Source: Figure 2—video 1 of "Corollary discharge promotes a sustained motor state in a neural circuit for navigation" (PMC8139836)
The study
The authors image calcium in head neurons of worms that can still move, to examine how temperature and locomotion are represented in the circuit used to navigate towards warmth.

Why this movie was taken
It is a sample recording from a wild-type worm, grown at 25°C and held under a coverslip on agarose so that it can bend and shift locally but not leave the field. Temperature oscillates below the preferred temperature. Left: spinning-disc confocal image of the head, GCaMP6s (green, calcium sensor) and wCherry (red, reference), with a clock and labels for RME, AIY neurite, SMDV, SMDD, AVA and RIM; signals come from cell bodies except for AIY. Right: green/red ratio traces, top to bottom AIY, AVA/E, RMEL/R, SMDV, SMDD, RIM. Background colours: blue-orange stripes, temperature stimulus; green, forward run; red, reversal. About 1.2 volumes per second, played at 5x; clock 0 to 598.11 s. No scale bar.

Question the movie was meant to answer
How does the activity of each neuron relate to the temperature stimulus and to the worm's direction of movement?

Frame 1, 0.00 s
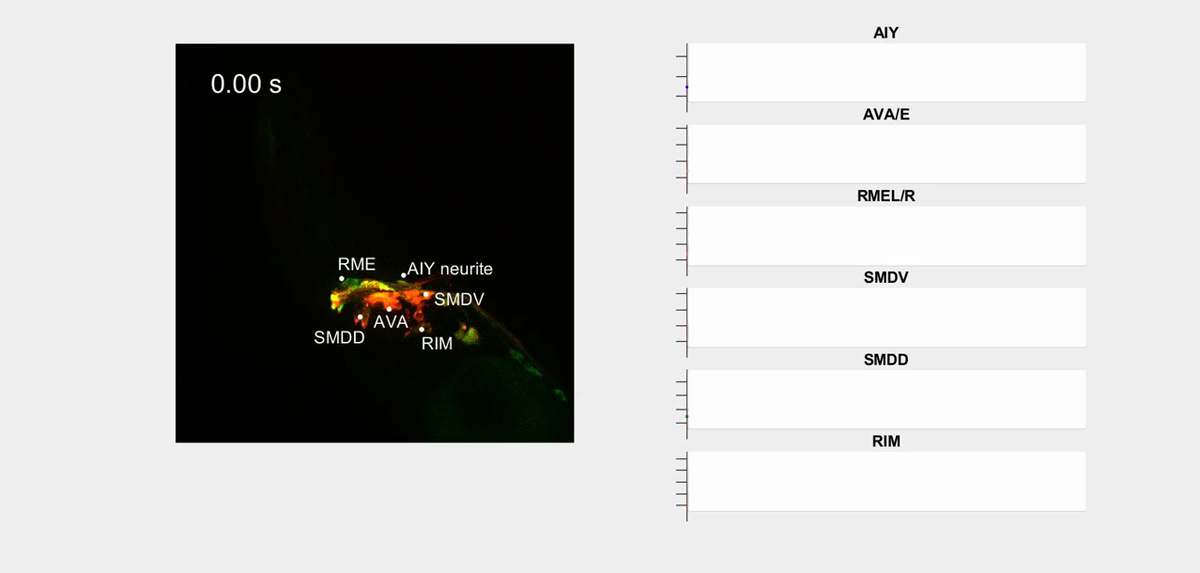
This movie shows the thermotaxis circuit in the head of *C. elegans*, where interneurons and motor neurons around the nerve ring link temperature to the choice between crawling forward and reversing. From other work, the thermosensory neuron AFD drives AIY, an interneuron that favours forward runs. AVA, AVE and RIM promote reversals, while the SMDV and SMDD motor neurons bend the head ventrally and dorsally. Among the RME motor neurons, RMED/V limit head bending, whereas ablating the RMEL/R pair traced here had no obvious effect on it (PMC4854516). AIY is read from its neurite because its synaptic calcium signals arise there, and its soma responds little. A worm grown at 25°C and held below that temperature should seek warmth, running longer when warming and turning back when cooling. The oscillating stimulus tests whether each neuron follows temperature, movement or both, and wCherry helps separate calcium changes from shifts of the moving head.

At the start, the AVA, SMDV, SMDD and RIM cell bodies are dominated by wCherry, which fits a quiet reversal circuit. GCaMP6s is relatively stronger near RME and along nearby processes, but uneven expression of the two proteins could look the same. With the traces barely begun and no movement scored yet, the behavioural state is undetermined.

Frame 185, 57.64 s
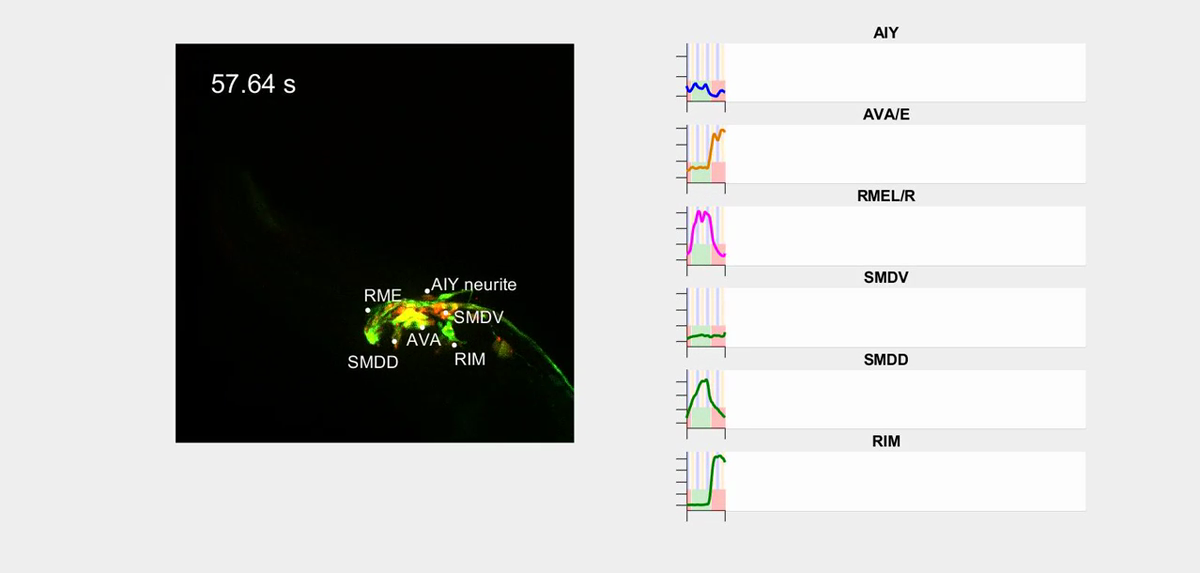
The circuit has switched from a forward-run state to a reversal state. After a brief scored reversal at the very start, the worm runs forward: RMEL/R calcium climbs quickly to a plateau and SMDD rises more gradually while the faint head holds a dorsal bend. AVA/E and RIM stay flat through about two temperature cycles of 15 s. From about 32 s, AVA/E and RIM climb together to high levels within roughly 10 s, RMEL/R and SMDD fall, and from about 37 s the worm is scored as reversing. The RIM soma and the processes running back along the ventral cord now show strong GCaMP6s; the latter are probably AVA/AVE axons, which drive backward motor neurons.

AVA, AVE and RIM are known to be electrically coupled, which could explain their joint rise; RIM tyramine might help silence head motor neurons. SMDD has already begun to decline by then, so the end of dorsal drive slightly precedes the surge. AIY's small fluctuations dip at the switch, consistent with lost forward drive, then partly recover despite the reversal. During the reversal the head leaves its dorsal bend and begins to tilt ventrally, with SMDV only just starting to rise.

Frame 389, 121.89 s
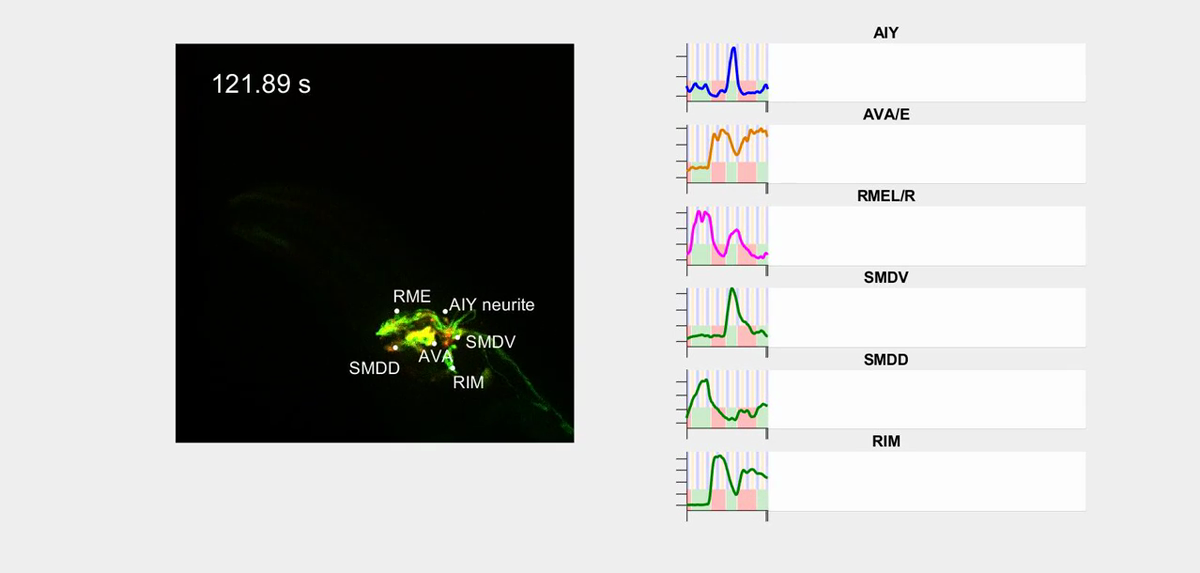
The circuit leaves reversal through a short run that begins with a ventral turn, then returns to reversal. From about 58 s AIY fires its first large transient and SMDV rises steeply, while RMEL/R recovers partially and AVA/E and RIM fall. The head holds a sharp ventral curl as SMDV peaks near 68 s, matching the ventral post-reversal turns seen in other work. By about 76 s reversal resumes: AVA/E and RIM climb again as AIY and SMDV decay, and the head swings slowly between dorsal and ventral.

Several temperature cycles passed without another such AIY transient, so AIY is not simply following temperature. The transient coincides with the return to forward movement. In a companion worm held at constant temperature, AIY fires similar transients at most such returns, so the motor switch alone may be enough to produce this one.

From about 106 s the worm is scored forward, yet AVA/E stays high, while RIM declines slightly and SMDD creeps up. AVA/E calcium therefore does not strictly report direction.

One caution: at 68 s the soma beside the SMDD label brightens, though the trace that peaks is SMDV. SMDV somata lie dorsally and SMDD somata ventrally (PMC6010301), and the soma beside the SMDD label lies on the dorsal side, so the two image labels are probably exchanged while the traces are named correctly.

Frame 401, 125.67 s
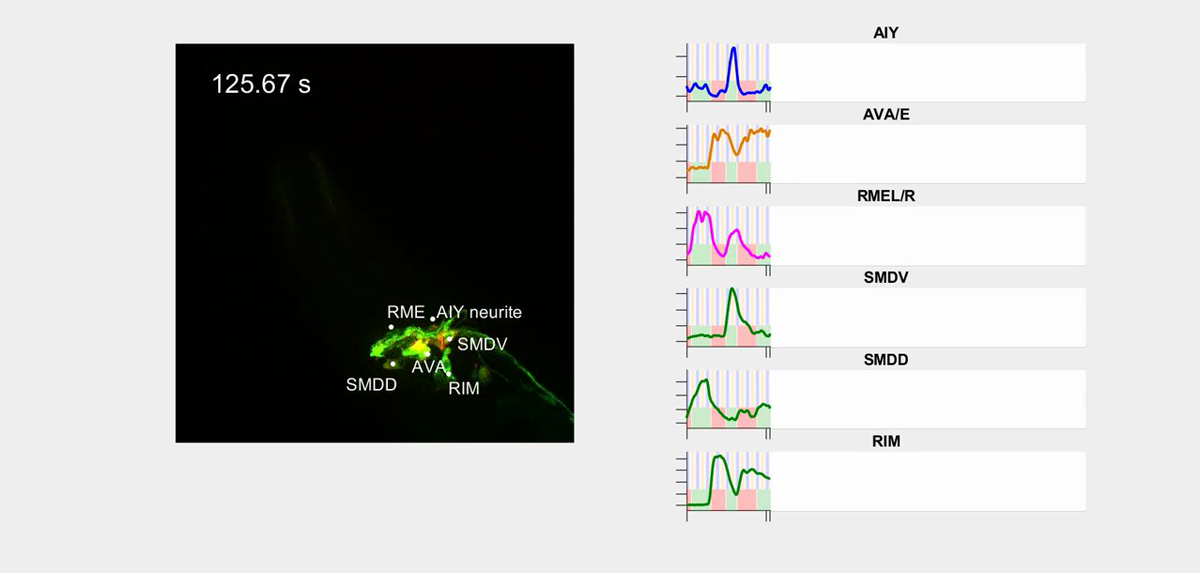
The worm swings its head through a bend while the circuit keeps its mixed state. Over about 4 s the nose sweeps from slightly one side of the body axis to the other, moving faster in the second half, while the nerve ring stays nearly in place. The swing is probably toward the side carrying the nerve-cord processes, which would make it ventral.

This movement brings no large transient: AVA/E stays high, RIM keeps drifting down, RMEL/R remains low, and AIY shows only a small fluctuation, all while the worm is scored forward. Known head motor neurons not measured here, such as RMD and SMB, could contribute to the bend.

The soma beside the SMDD label does shift from wCherry-dominated toward more GCaMP6s late in the swing, yet neither SMD trace shows a clear matching rise. If the labels are exchanged, this could be early SMDV activity driving the ventral bend, but a focus change is also possible.

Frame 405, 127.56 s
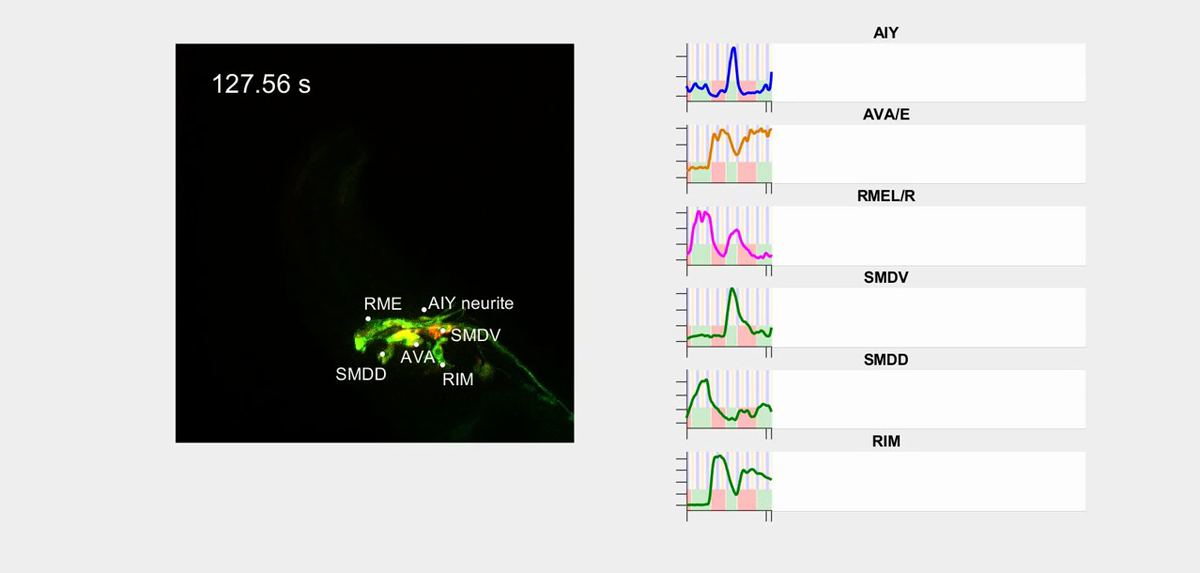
AIY is switching on as the worm deepens the ventral head bend. Within about 2 s its calcium climbs from the low fluctuating level to roughly half of the earlier transient's peak, while the nose curls further toward the side carrying the nerve-cord processes. The nerve ring shifts slightly toward the nose, consistent with the scored forward movement.

AVA/E is still high, RIM is still drifting down, and RMEL/R stays low. AIY can therefore begin to rise before AVA/E calcium falls, so any inhibition from this reversal state is not absolute. Because forward movement was scored about 20 s earlier without a large AIY response, AIY seems to follow the change in circuit state rather than crawling direction itself. Temperature input from AFD may add to it, but a motor-related signal or bend-related feedback is also possible.

The soma beside the SMDD label looks greater in GCaMP6s relative to wCherry, and SMDV, not SMDD, ticks up at the end of its trace. This again favours exchanged labels and early SMDV recruitment, as in the first AIY transient.

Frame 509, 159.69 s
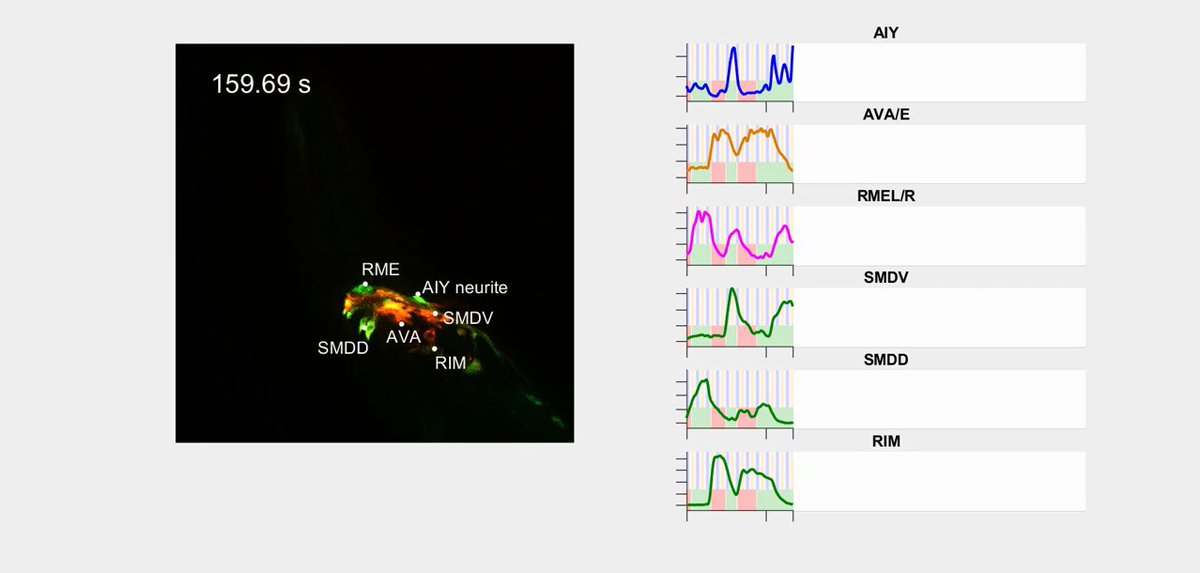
The circuit completes its shift into the forward-run state, and AIY now fires about once per 15 s temperature cycle. AIY peaks near 130 and 147 s and is climbing to a third, taller peak at 160 s, at nearly the same phase of the stimulus each time, whereas earlier cycles mostly left it quiet. Thermosensory drive, probably from AFD, may therefore evoke large AIY responses once the reversal circuit lets go, though the first transient could belong to the state change itself.

AVA/E begins falling just after AIY's first rise, and both AVA/E and RIM approach baseline by the end; the RIM soma and nerve-cord processes lose GCaMP6s, supporting their AVA/AVE identity. AIY could help suppress reversal drive, though the order alone does not prove it. RMEL/R recovers as these cells decline, then dips.

SMDV climbs to a plateau while SMDD falls to baseline. The head holds its ventral curl until about 151 s; the nose then partly unwinds with SMDV still high, but the head as a whole still leans ventrally. SMDV calcium therefore fits a held bend better than moment-to-moment nose position. The soma beside the SMDD label brightens in GCaMP6s, strengthening the case for exchanged labels.

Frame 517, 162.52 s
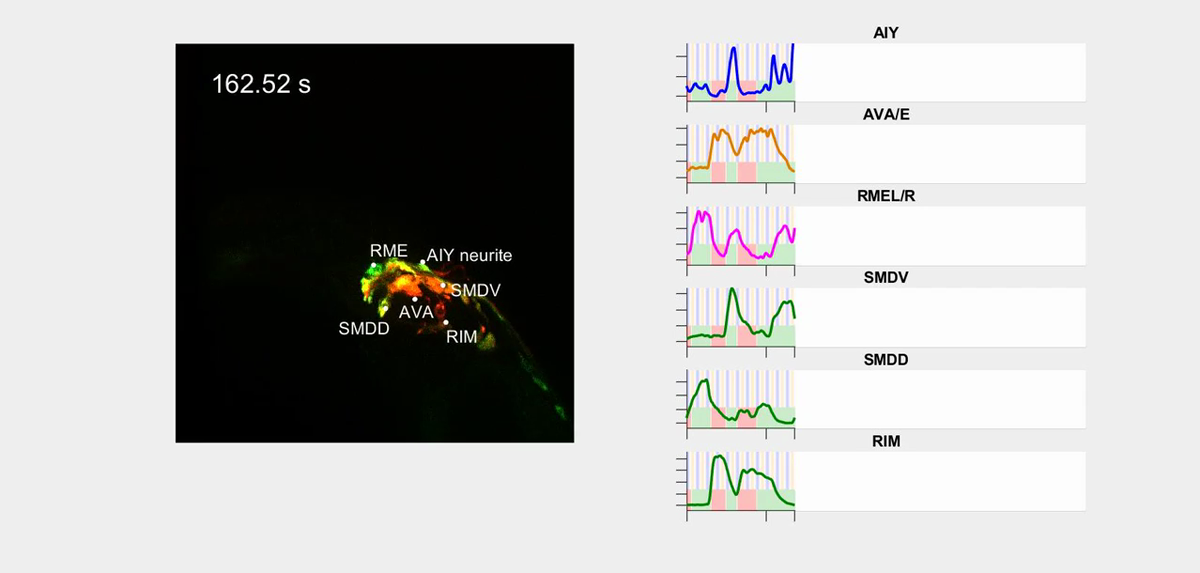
The head motor circuit swaps sides during the forward run, and the worm swings its nose from ventral to dorsal in under 3 s. The faint nose, first tilted toward the side carrying AIY and the nerve-cord processes, crosses the body axis to the other side. SMDV falls from its plateau as SMDD lifts slightly off baseline, the pattern expected if SMDV is releasing ventral muscle and SMDD starting to drive dorsal muscle. SMDV's decline began just before the swing, but SMDD has barely risen when the head is already dorsal, so SMDD calcium trails the bend. The soma beside the SMDD label loses GCaMP6s relative to wCherry, following the SMDV trace and again favouring exchanged labels.

RMEL/R rebounds with the swing, possibly reflecting head-bend coupling. AIY reaches its tallest peak so far near 160 s, as the head leaves its ventral bend. AVA/E and RIM stay near baseline, so the swing needs no return of reversal drive.

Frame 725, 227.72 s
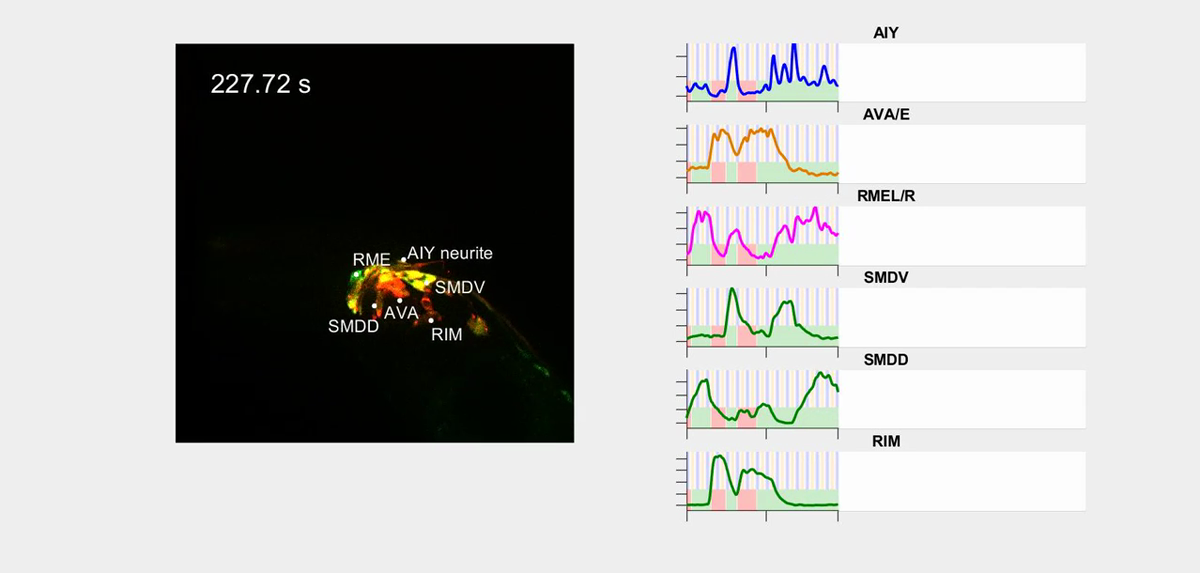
The circuit has settled into a long forward run, and head motor drive passes from SMDV to SMDD. The faint head holds one dorsal bend from the swing near 161 s to the end of this interval. SMDV calcium decays slowly to baseline while SMDD ramps for about 40 s, peaks near 201 s, then begins to fall with the head still dorsal. SMDD calcium therefore accumulates during a sustained bend that the 3 s swing had already set. Stretch-dependent feedback is one possible source, since SMDD neurons are reported to sense head bending (PMC6010301). The soma beside the SMDD label loses GCaMP6s as the one beside SMDV gains it, opposite to the named traces and the strongest evidence yet that the labels are exchanged.

RMEL/R climbs to a peak near 192 s, then eases, while AVA/E and RIM stay at baseline throughout.

AIY falls from its tallest peak to small fluctuations, with one moderate peak near 205 s at the same stimulus phase as the earlier ones. The forward state therefore permits thermal responses but does not set their size. Adaptation of thermosensory drive is one possible reason.

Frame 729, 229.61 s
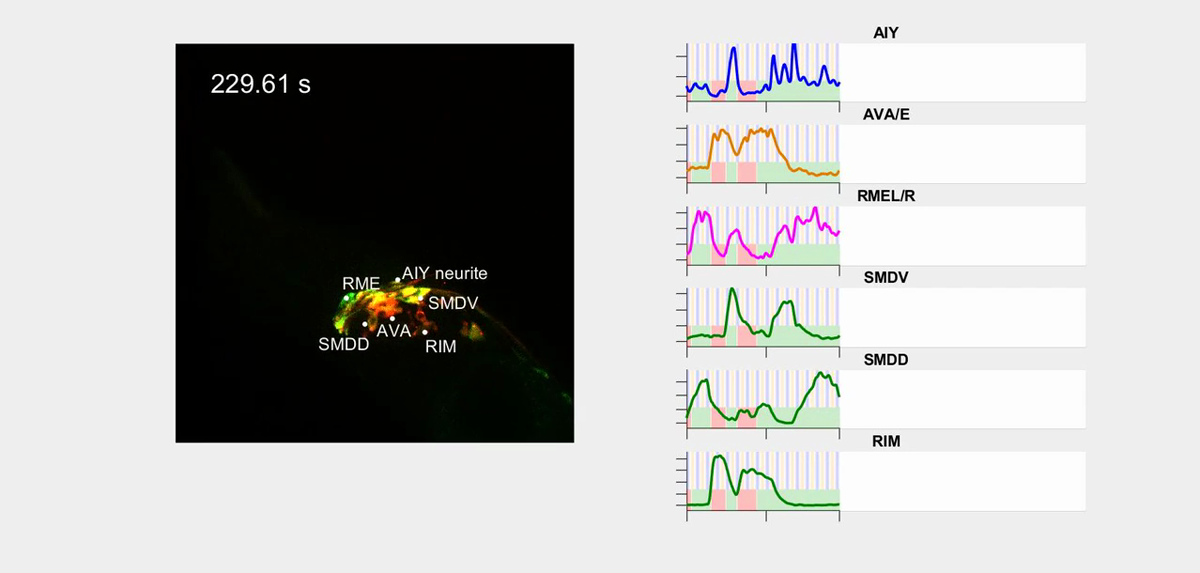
The worm swings its nose ventrally as the long dorsal phase of head drive winds down. Within about 2 s, the faint nose leaves its held dorsal bend, crosses the body axis and tilts toward the side carrying AIY and the nerve-cord processes. The nerve ring shifts the opposite way and slightly noseward, as expected if the head flexes in front of it during forward movement.

SMDD calcium had been falling for more than 10 s before the swing, probably because dorsal muscle drive was being released, while the SMDV trace is still at baseline. The soma beside the SMDD label nevertheless gains GCaMP6s relative to wCherry. If the labels are exchanged, this could be SMDV starting to be recruited, although the moving head may also have changed focal plane.

AVA/E and RIM stay at baseline, so this bend belongs to the forward run and needs no reversal drive. AIY shows no new transient, unlike the ventral bend at 127 s, so such bending does not reliably bring AIY activity with it.

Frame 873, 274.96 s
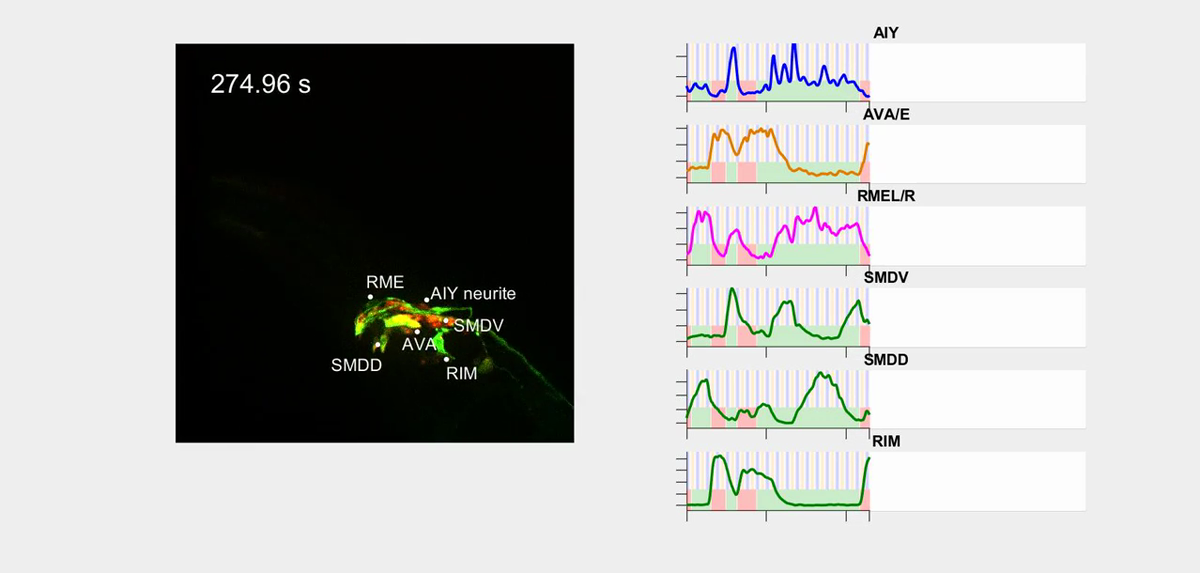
The circuit holds a ventral bend late in the forward run, then switches abruptly into reversal. SMDV calcium ramps for about 30 s from near 230 s while SMDD falls to baseline, and the faint nose stays curled ventrally. Slow SMDV activity therefore probably sustains this bend. The soma beside the SMDD label brightens in GCaMP6s as SMDV rises and dims as it falls, while the soma beside SMDV fades with SMDD, so exchanged labels are now very likely.

At about 262 s AVA/E and RIM rise together within seconds, RMEL/R drops, and reversal is scored. The RIM soma and nerve-cord processes regain GCaMP6s, the nerve ring moves back from the nose, and the nose swings toward the body axis. SMDV falls and SMDD ticks up slightly.

AIY makes a small peak near 237 s, then sinks to one of its lowest levels during reversal, consistent with motor-state suppression. The run outlasted many temperature cycles, so temperature may bias this switch but does not trigger it every cycle.

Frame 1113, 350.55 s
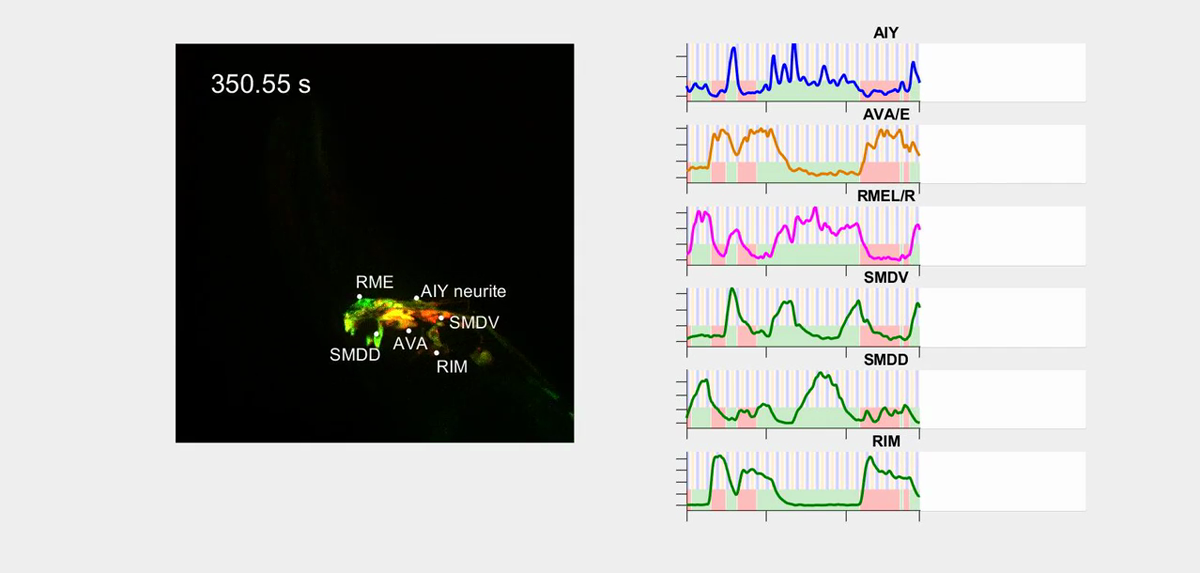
The circuit holds a reversal for about a minute, then returns to forward drive through a ventral turn. AVA/E stays high after an early dip, while RIM peaks near 276 s and decays to a lower plateau. Their shared onset fits electrical coupling, but the divergence suggests that RIM has its own adaptation or inhibition. The faint head swings slowly between dorsal and ventral tilts, about once every 20–27 s, unlike the held bends of forward runs. SMDD ripples, often a few seconds after a dorsal tilt, while SMDV and RMEL/R fall to baseline, so small SMDD signals and unmeasured head motor neurons probably share this movement.

After a brief forward bout and short reversal, forward movement resumes near 335 s. AIY makes a small peak around the first bout and a large one near 339 s, so its activity again returns with forward drive. SMDV and RMEL/R climb as SMDD falls and the nose curls steeply ventrally. RIM and AVA/E decline but remain above baseline, and the RIM soma loses GCaMP6s. The soma beside the SMDD label brightens with the SMDV trace, supporting exchanged labels once more.

